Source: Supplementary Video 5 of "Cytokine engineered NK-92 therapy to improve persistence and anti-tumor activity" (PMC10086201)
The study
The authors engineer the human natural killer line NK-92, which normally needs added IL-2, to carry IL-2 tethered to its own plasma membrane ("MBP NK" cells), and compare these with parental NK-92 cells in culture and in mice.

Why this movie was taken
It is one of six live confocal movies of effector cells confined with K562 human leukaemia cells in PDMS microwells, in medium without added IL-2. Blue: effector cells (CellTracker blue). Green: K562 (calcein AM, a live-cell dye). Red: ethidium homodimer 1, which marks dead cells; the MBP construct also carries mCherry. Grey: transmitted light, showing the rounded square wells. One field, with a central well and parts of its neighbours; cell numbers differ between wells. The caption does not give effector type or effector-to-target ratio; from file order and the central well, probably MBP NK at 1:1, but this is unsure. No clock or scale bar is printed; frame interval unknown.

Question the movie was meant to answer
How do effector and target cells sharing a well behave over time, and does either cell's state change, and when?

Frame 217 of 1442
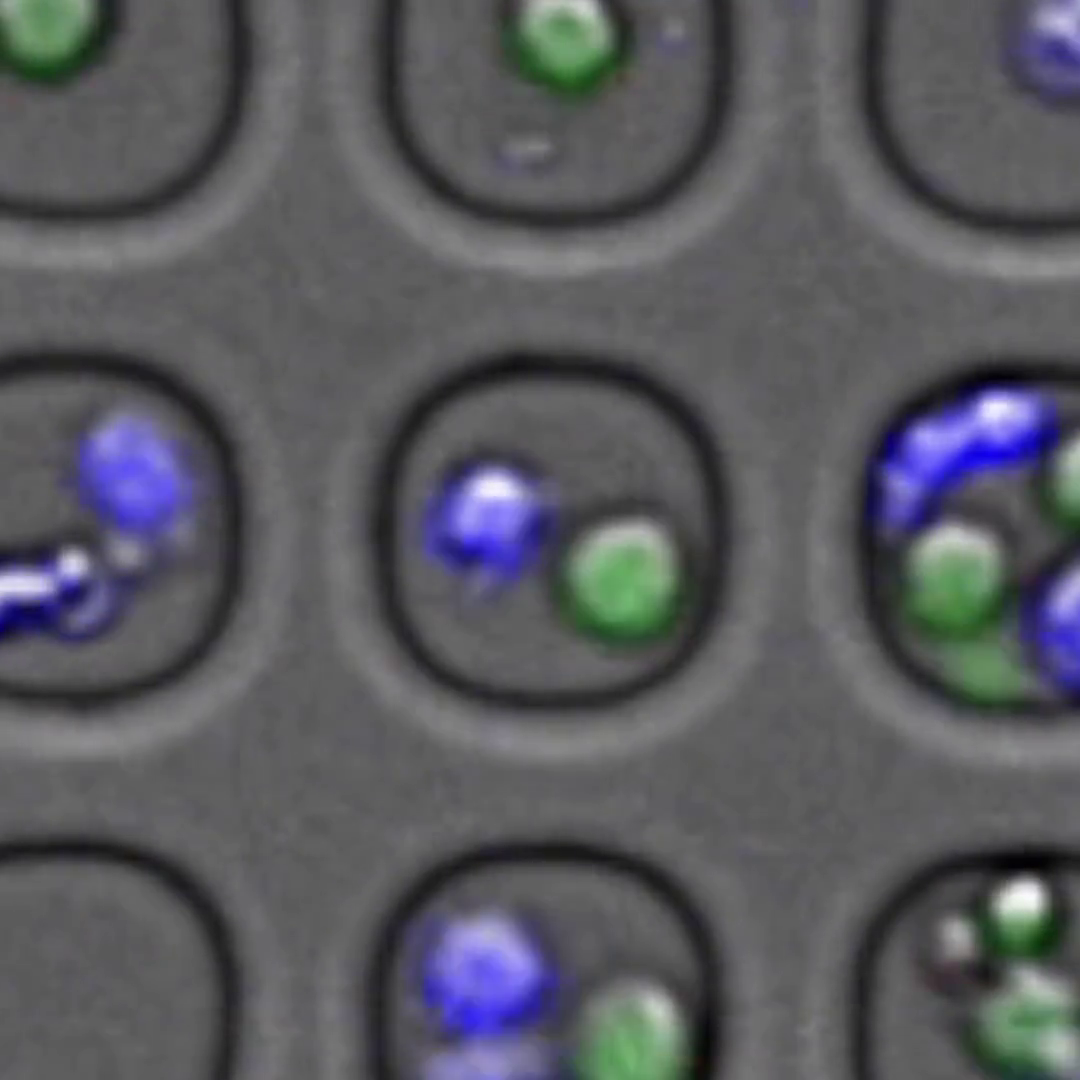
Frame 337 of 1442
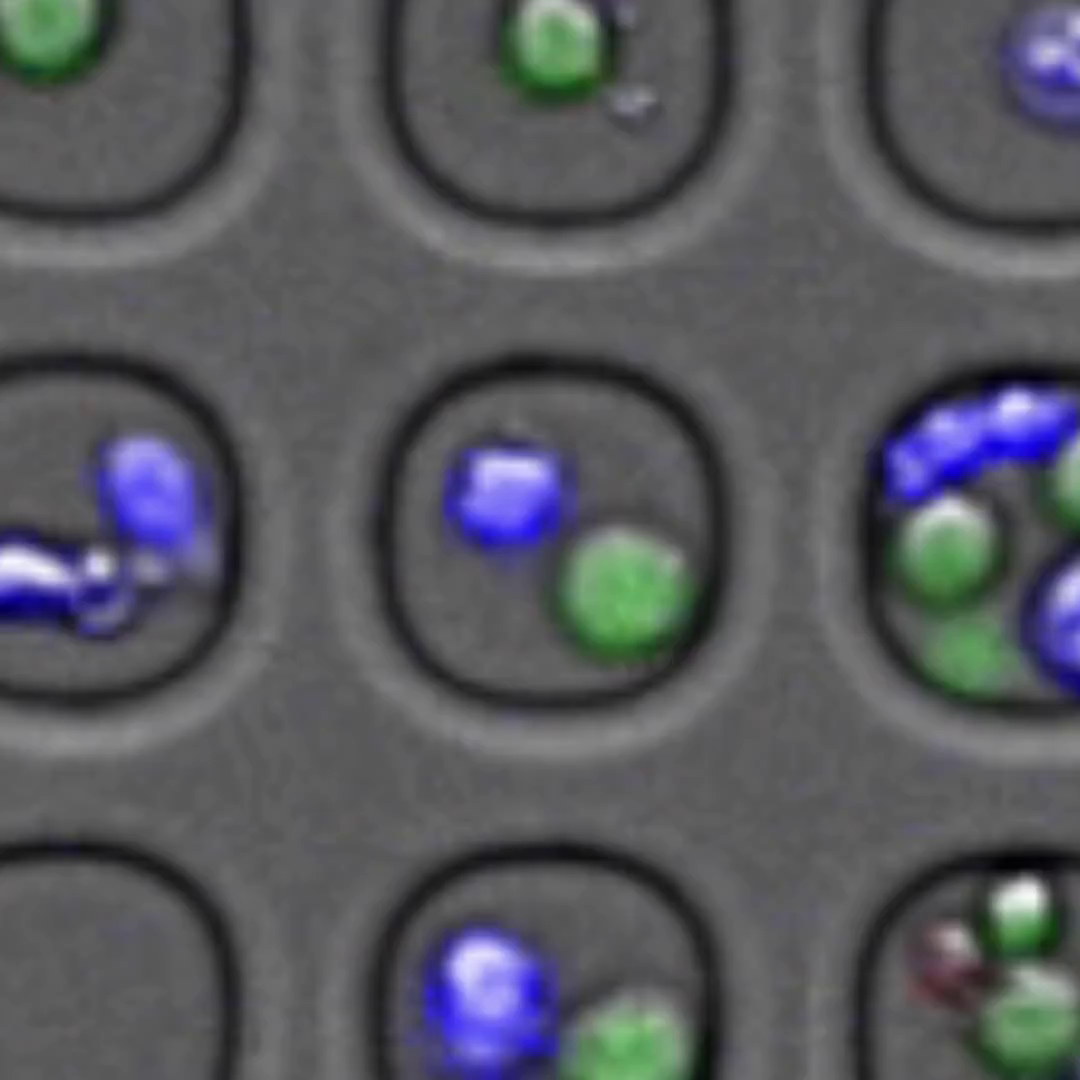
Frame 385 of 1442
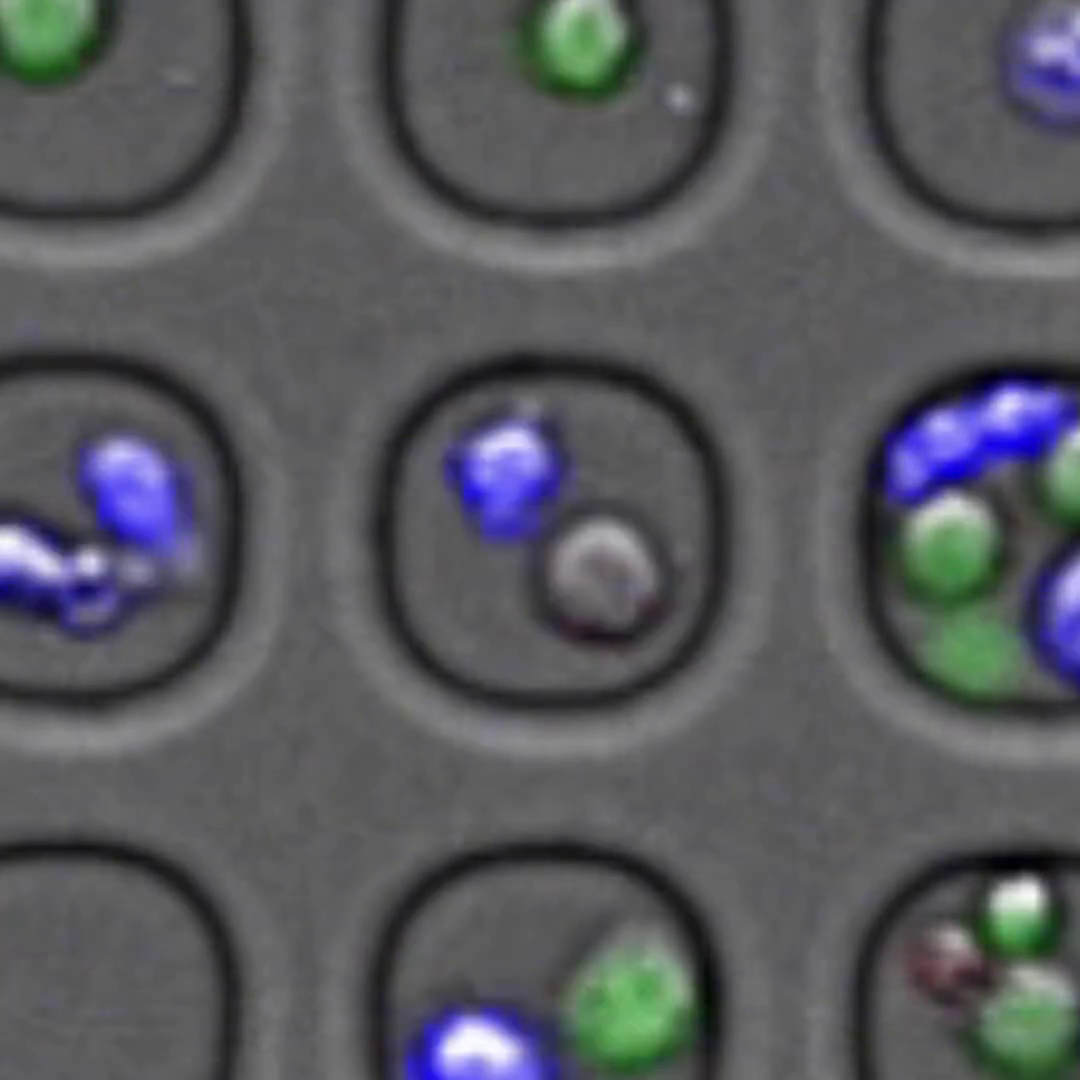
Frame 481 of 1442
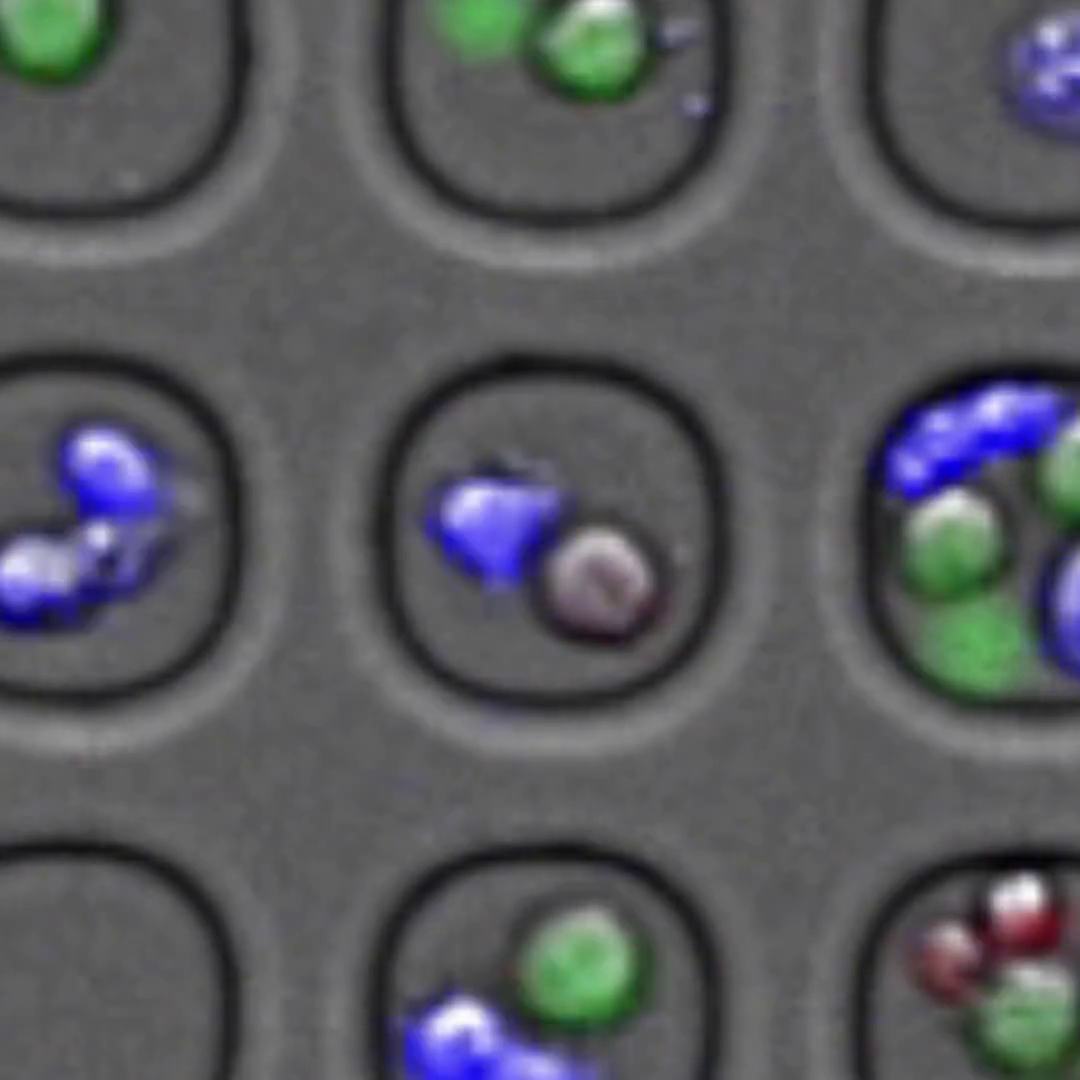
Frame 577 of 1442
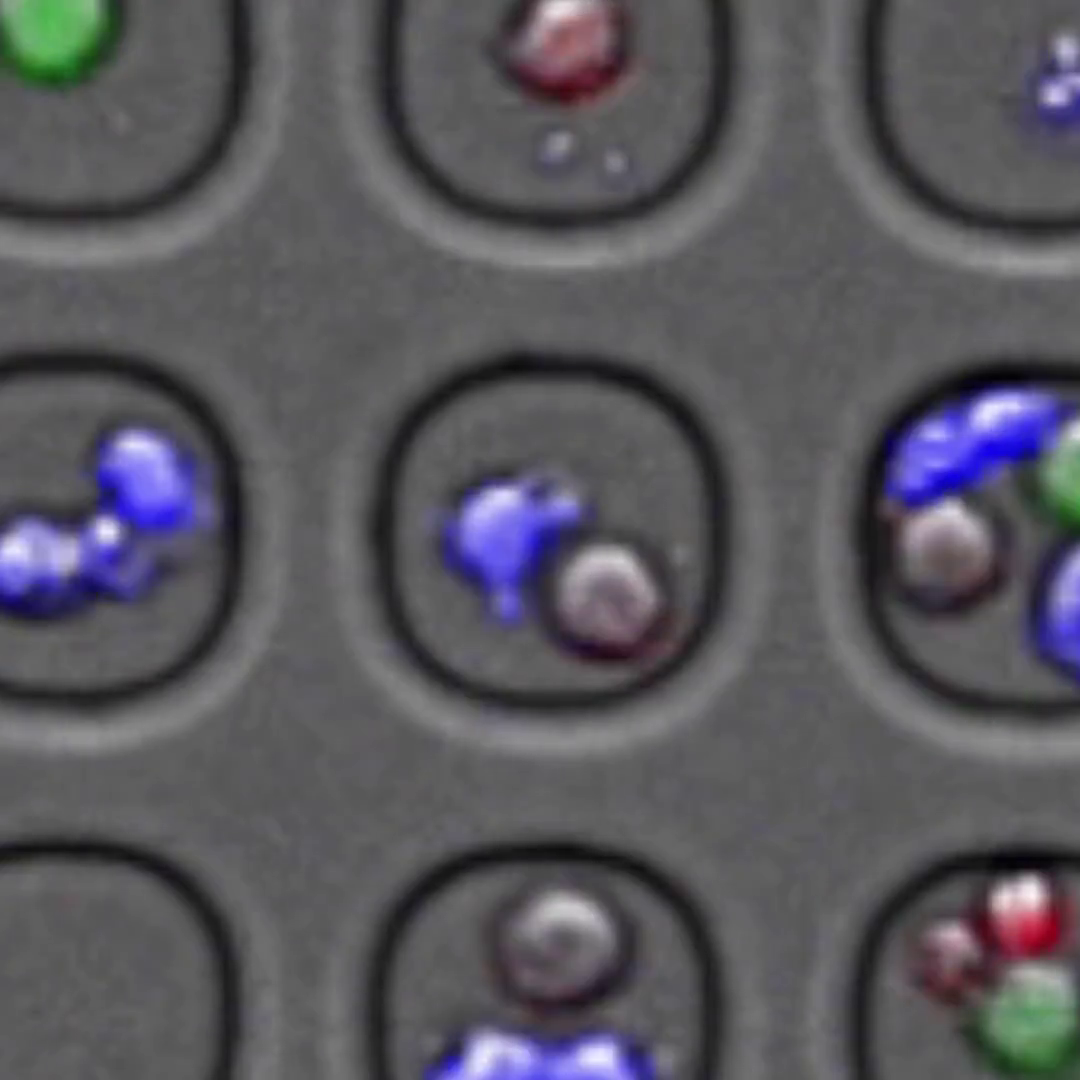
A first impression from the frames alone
One large, long-lived cytosolic blister precedes lysis, and the swelling of the central K562 may be the same blister seen end-on. Seen: a smooth, calcein-filled lobe with almost no transmitted-light rim sits on three K562 cells. In the crowded well it lasts from about frame 217 until lysis at 553-577. Each lobe empties in the same image step as its cell. The central K562 shows no side lobe, but its calcein area grows and its rim blurs (about 247-371). After rupture, the sharp-rimmed corpse is close to its original size. Inference: the central cell may not have swollen uniformly; an organelle-poor blister could have covered it along the viewing axis. All four would then share one pre-lytic form. Known: blebs that do not retract suggest failed cortical reattachment, as after sublytic pore damage. The long life in the crowded well is notable because ordinary blebs retract quickly, though the frame interval here is unknown.

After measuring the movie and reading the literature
Leukaemia cells bulge a large bubble before bursting
In three movies of probable engineered killer cells, 6 of about 17 dying leukaemia cells clearly pushed out one large bubble of cell fluid, kept it for a few to about twenty images, and then lost the dye from body and bubble in the same image.

Some leukaemia cells in this movie do not go dark at once. They push out one large, smooth bubble of cytosol and keep it until they burst. What cannot be tested comes first: there is no K562-only movie, no z-stack and no membrane or actin marker, so neither the cause nor the part played by the killer cell is shown.

The picture changes only every 24 file frames. In the crowded well the lobe is separate by 217 and grows to almost the body's projected area (7690 against 7929 px); both are dark at 577. In the well above, a lobe appears at 433 and empties with its cell by 529. The corner lobe is cut off by the frame and only possible. Over Videos 4-6, by eye, 6 of about 17 lysing K562 had a clear lobe, 4 were ambiguous and 7 showed none. All six clear lobes emptied in the same image as the body.

A second cell is unlikely for these six: the lobe is almost rimless, grows in place while the body does not shrink, and one corpse remains. An osmotic bleb fits best, but some results pull against it. Normalised dye in the crowded well rose, then fell by about a third from its peak while staying above its start. Brightness did not drop as simple dilution predicts. One ambiguous patch in Video 4 was lost before its cell. Faint red at some rims may precede lysis.

The central K562 did enlarge: 48% in half-maximum area against at most 15% in a survivor. Its transmitted outline widened too, and the lower K562 looked larger and then smaller again while alive, so blister, swelling and focus change all remain open. The idea that all four cells share one form is not supported.

No lobe was seen in Videos 1-3, where some targets form many small blebs. Few cells lyse there, imaging differs, and my detector failed, so this is not a control.

The paper plots lysis time and percentage. A lobe is visible but unremarked in its Figure 5A, third MBP row. Panels suggest about 2.5-3 min per image, roughly 35-45 min for the crowded-well lobe.

The form is known: pore-treated cells merge blebs into one vesicle and rupture, and NK-induced necroptosis gives large blebs. What is left is a long-lived single lobe in a subset of K562 beside NK-92-derived cells: a new case of a known kind.

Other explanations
1. Lobe is a second K562: about 5% for the 6 clear cases. Against: no rim, grows in place, emptied with its partner in 6 of 6, one corpse left. More likely (about 35%) for the ambiguous crowded Video 4 patches.
2. Out-of-focus or display artefact: about 5% for the clear lobes. Against: body in focus, green only, different times in different cells.
3. Apoptotic blebbing: about 10%. Against: one lobe, no retraction, abrupt lysis. Cells with many small blebs in Videos 2-3 look different.
4. Imaging or medium stress rather than NK damage: about 20%, can overlap with an osmotic bleb. For: no K562-only movie, and no whole NK visible in the cropped well above. Against: the top-left K562 stays green under the same light, but it is one cell in a cropped well.
5. Gasdermin, perforin or MLKL as the specific route: cannot be tested here; these are upstream versions of the best explanation, not exclusive rivals.

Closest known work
Nearest in form: PMC5082891 (opened). Nystatin-treated CHO cells: blebs grow and merge into one 'cell-vesicle', actin is lost at large blebs, the vesicle ruptures; calcein-loaded cells were imaged. Differs: chemical pore, no killer cell.
Nearest in setting: PMC8323222 (opened). NK granzyme B gives actin loss, leakage and large blebs before necroptotic lysis of epithelial targets. Differs: MCF7 and primary NK; no single long-lived cell-sized lobe in the passages read.
PMC6294780 (opened): pyroptotic macrophages swell up to 50% from about 13 min before rupture and contract after; balloons come with rupture. Differs: timing and cell type.
PMC4820656 (opened): NK/K562 microwells, calcein loss as death readout; no blister in the passages returned.
PMC8293990 and PMC3513597: abstracts only.
Left as new: only the duration and single form of the lobe in some K562 sharing wells with NK-92-derived cells. The search was limited to open papers.

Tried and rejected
An automatic rimless-green detector fired in all movies, including Videos 1-3; not used. The central-cell radial rim profile was contaminated by the well wall and mis-centred corpses, so it does not separate blister from swelling. Fixed-threshold area was dropped because the survivor also grew with brightness. The two-cluster split forces two parts, so areas in Video 6 are approximate. The exact frame interval could not be fixed. Lobe direction away from the NK cell was an impression only. Withdrawn: my earlier draft's statements that dye loss before lysis was absent, that ethidium appears only after calcein loss, and that killer strength may select the shape of dying; the measurements do not carry them.

